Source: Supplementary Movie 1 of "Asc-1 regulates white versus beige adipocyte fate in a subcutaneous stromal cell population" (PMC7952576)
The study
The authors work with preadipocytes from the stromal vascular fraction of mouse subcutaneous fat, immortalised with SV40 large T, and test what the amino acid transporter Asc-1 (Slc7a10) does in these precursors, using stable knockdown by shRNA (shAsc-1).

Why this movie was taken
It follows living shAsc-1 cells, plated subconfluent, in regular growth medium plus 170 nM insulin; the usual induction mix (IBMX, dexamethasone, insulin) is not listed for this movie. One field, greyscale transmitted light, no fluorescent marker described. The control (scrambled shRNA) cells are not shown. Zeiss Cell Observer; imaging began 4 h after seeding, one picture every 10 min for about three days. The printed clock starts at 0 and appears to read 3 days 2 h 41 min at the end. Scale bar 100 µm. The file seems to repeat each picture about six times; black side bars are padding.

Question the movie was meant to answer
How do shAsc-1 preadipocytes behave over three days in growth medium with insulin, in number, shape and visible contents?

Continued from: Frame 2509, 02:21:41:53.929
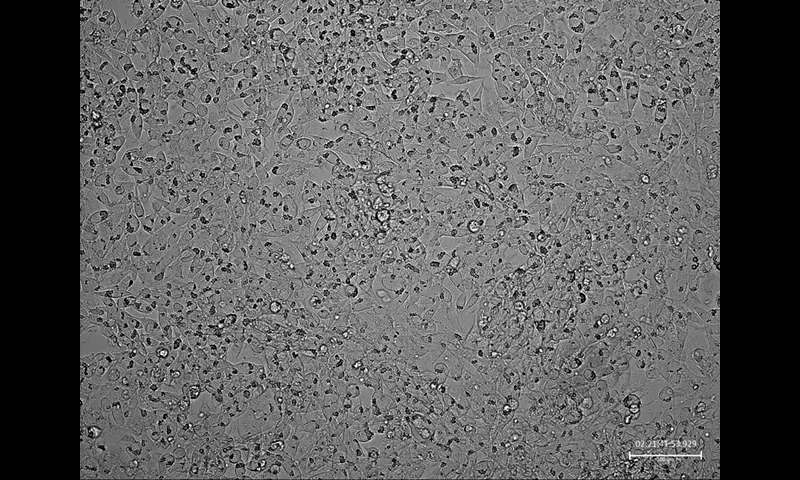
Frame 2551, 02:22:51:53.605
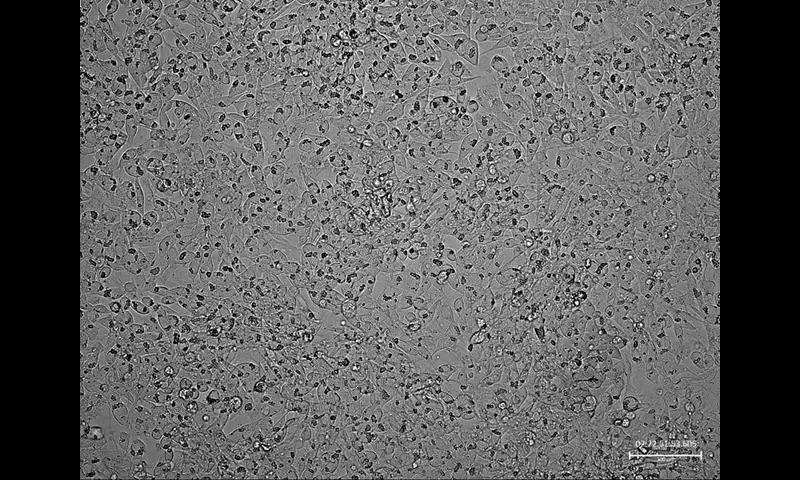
The shAsc-1 precursors continue to lose swollen cells, while the rounded cell just right of centre, whose fate was open, probably divided. It became two-lobed by 21:51 and irregular by 22:01, then was no longer distinct by 22:11. That sequence fits cytokinesis and re-spreading, although blebbing and detachment remain possible after such long rounding. Left of centre, the swollen group crumpled into a tangle of dense-edged pieces that persists, as collapsed dead cells held together on the sheet would.

In the upper-centre gap, the angular, granular body drew in and looked rounder by 22:31, so its fate stays unclear, whereas the spindle daughter beside it remains spread. A broad cell with a trailing point also moved into this gap from above, showing that neighbours remain motile.

Just below, an enlarged cell carries large dark clumps in an arc along its edge, sharply outlined from about 22:01. Droplets or vesicles pushed aside by a nucleus or vacuole could produce this, but one such cell does not establish fat storage. Granules elsewhere rose only slightly over this hour, in line with the slow trend.

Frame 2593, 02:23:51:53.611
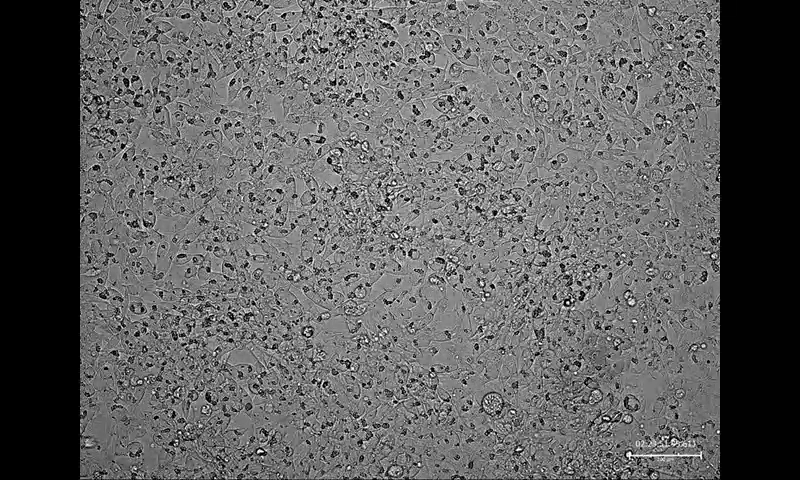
The shAsc-1 precursors keep shedding or breaking up dead material, and one cell now shows unusually packed contents. Near the bottom, just right of centre, a large round cell roughly 30 µm across appeared by about 23:20 and has stayed, filled with many small, refractile granules. It is the closest yet to a droplet-packed cell, but it appeared within some 20 min, too fast for lipid synthesis. A cell that already held vesicles or droplets probably rounded up, and its size suggests an oversized, perhaps polyploid cell entering mitosis. A vacuolated dying cell is equally possible, and a lipid stain would be needed to decide.

Left of centre, the crumpled tangle first spread out, then thinned by 23:51, as dead fragments might when they disperse. Just above it, bright round cells gathered into a new cluster, so local loss probably continues.

The enlarged cell with the arc kept its dark clumps, drawn closer together from about 23:20 but still inside a clear cell outline, so these contents last even as their arrangement shifts. Dark clumps in the rest of the sheet also rose slightly again.

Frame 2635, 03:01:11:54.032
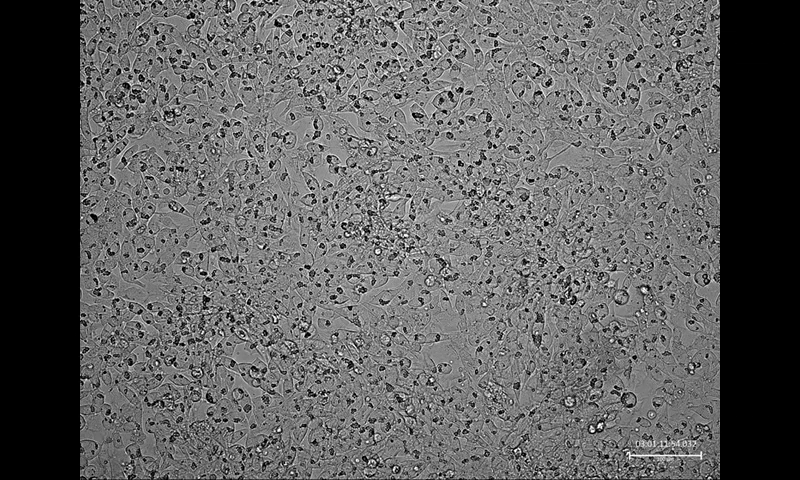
The shAsc-1 precursors lose the round cell that most resembled a droplet-packed adipocyte, which argues against my tentative reading of it as closest to fat storage. That large, granule-filled cell near the bottom held its outline until about 00:10, burst into some ten bright blebs within about 10 min, drew together again by about 00:50, and lay as a flattened, granular patch at 01:11. An oversized cell leaving a failed or multipolar mitosis with violent blebbing fits this as well as a vacuolated dying cell does, so its granules may be ordinary contents scattered by rounding.

Left of centre, the bright cells that had just gathered thinned within 20 min. A gap opened beside the tangle below them and then narrowed, while the tangle drew into a mass of small, dense-edged fragments. Dead material therefore moves and collects as living neighbours migrate around it. The lower-left gap also became less distinct.

In the upper half, several enlarged attached cells keep dark clumps around their rims throughout, including the former arc cell, now a smooth oval. Across the sheet clumps also became larger and more numerous, covering about a tenth more area than at 23:51. Growing droplets would fit this best, with lysosomes still possible; focus alone is an unlikely cause.

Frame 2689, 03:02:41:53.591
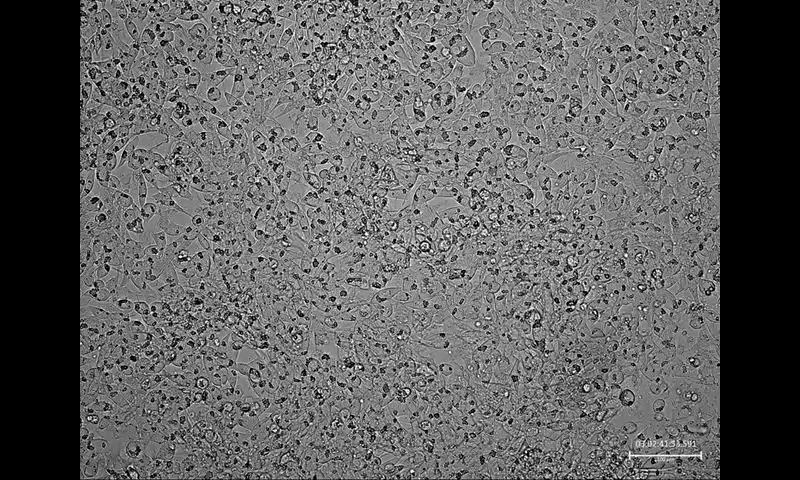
The shAsc-1 precursors end the movie still mobile, still clearing dead material and still slowly gaining dark contents. The mass of fragments left of centre loosened into strands by about 01:51 and was largely gone at the end, as loose apoptotic debris might be when neighbours move or it drifts off. A few bright round cells now sit just to its right, fate unknown. Gaps at the left and lower left are clearer again, so the sheet keeps opening as cells migrate, retract or are lost.

Enlarged, oval attached cells at upper centre and upper right kept their dark clumps at the rim or around the nucleus while loose cells around them changed, which again places these contents inside living cells. The clumps gained only a little in this last stretch, yet they now cover over half as much area again as at 2 d 16:41.

Over three days, these cells multiplied to near confluence, then kept dividing alongside death, some of them while already carrying granules, and dark contents built up steadily from about 1 d 12:30. Many elongated spindles have become compact, polygonal or oval cells. Insulin-supported early lipid storage is the likeliest reading, but lysosomes are not excluded and most carriers never became droplet-packed. Lipid staining and the scrambled control are needed to implicate Asc-1.

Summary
These are mouse preadipocytes with Asc-1 knocked down. Large T weakens their Rb and p53 brakes, and insulin probably supports both growth and lipid synthesis. At 0 h they were separate spindles and stars. They migrated and divided with brief rounding, daughters often re-spreading within 10-20 min, and closed most bare ground by about 16 h, forming an almost confluent sheet by 21-22 h. Followed divisions at about 12:20, 22 h, 2 d 14:11-14:51 and 2 d 19:21-20:11 show that proliferation continued in the crowded sheet. From about 1 d 04:40, dense or lobed cells accumulated in waves, many probably dying. Several of the largest clusters came from single oversized cells that rounded up and then blebbed violently. Gaps reopened as neighbours moved, retracted or were lost.

Dark granules thickened from about 1 d 12:30, spread through most of the sheet by 2 d 05:21, and formed perinuclear rosettes and crescents by 2 d 13:51. The build-up never stopped: the field holds about 50 sizeable clumps at 1 d 10:30, 290 at 2 d 05:21, 620 at 2 d 16:41 and 1,000 at the end. Many cells are now shorter, polygonal or oval. This suggests early lipid storage without the usual inducers, although droplet identity is unproven.

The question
The movie partly answers it. Number rises clearly: sparse cells at 0 h are nearly confluent by 21-22 h, and later division coexists with probable death. Shape changes more slowly, from elongated spindles at 0 h to compact, polygonal or oval cells at 2 d 21:41 and 3 d 02:41. Contents change most strongly: sparse specks at 22:31 become compact dark clumps covering about 6% of the field by 2 d 05:21 and 13-14% by the end. Spontaneous early adipogenesis, with many small droplets per cell, is my leading interpretation; lysosomes remain possible. Fully droplet-packed adipocytes are not established. Without the scrambled control, no change can be attributed to Asc-1 loss.

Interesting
First, cells that carry granules still divide. At 2 d 14:11-14:51 a cell with a ring of granules rounded up and passed them to both daughters; at 2 d 19:41 another gave most of its granules to one daughter. I am confident of both divisions. Fat storage usually goes with leaving the cell cycle, but dividing, droplet-containing 3T3-L1 cells have been filmed (PMC5407891), and large T-immortalised mouse embryonic fibroblasts can still become fat cells (PMC3285668). Live BODIPY with a FUCCI cell-cycle reporter would show whether the inherited granules are lipid and whether the share received predicts later filling.

Second, granules built up after confluence, unevenly between areas, and stay as perinuclear clusters instead of fusing into one large drop. This could be an early or multilocular (beige-like) fat cell state, or gathered lysosomes. Loss of Slc7a10 in white preadipocytes has been linked to more beige adipocytes, though inhibition in other cultures lowered thermogenic genes (PMC9512047). The arrangement is clear, its identity uncertain. BODIPY with perilipin-1 and LAMP1 would separate droplets from lysosomes; PPARγ and UCP1 would test fate, and varying seeding density would test the role of crowding.

Third, oversized cells about 30 µm across rounded up, waited from some 30 min to nearly 3 h, and burst into blebs; some then flattened again. Polyploid cells failing mitosis, expected when p53 and Rb are disabled, would fit, as would death from medium depletion or altered handling of serine and related amino acids. I am fairly confident of the sequence, not of its cause. A histone label with a caspase-3/7 reporter, medium changes, scrambled controls and Asc-1 rescue would distinguish these.

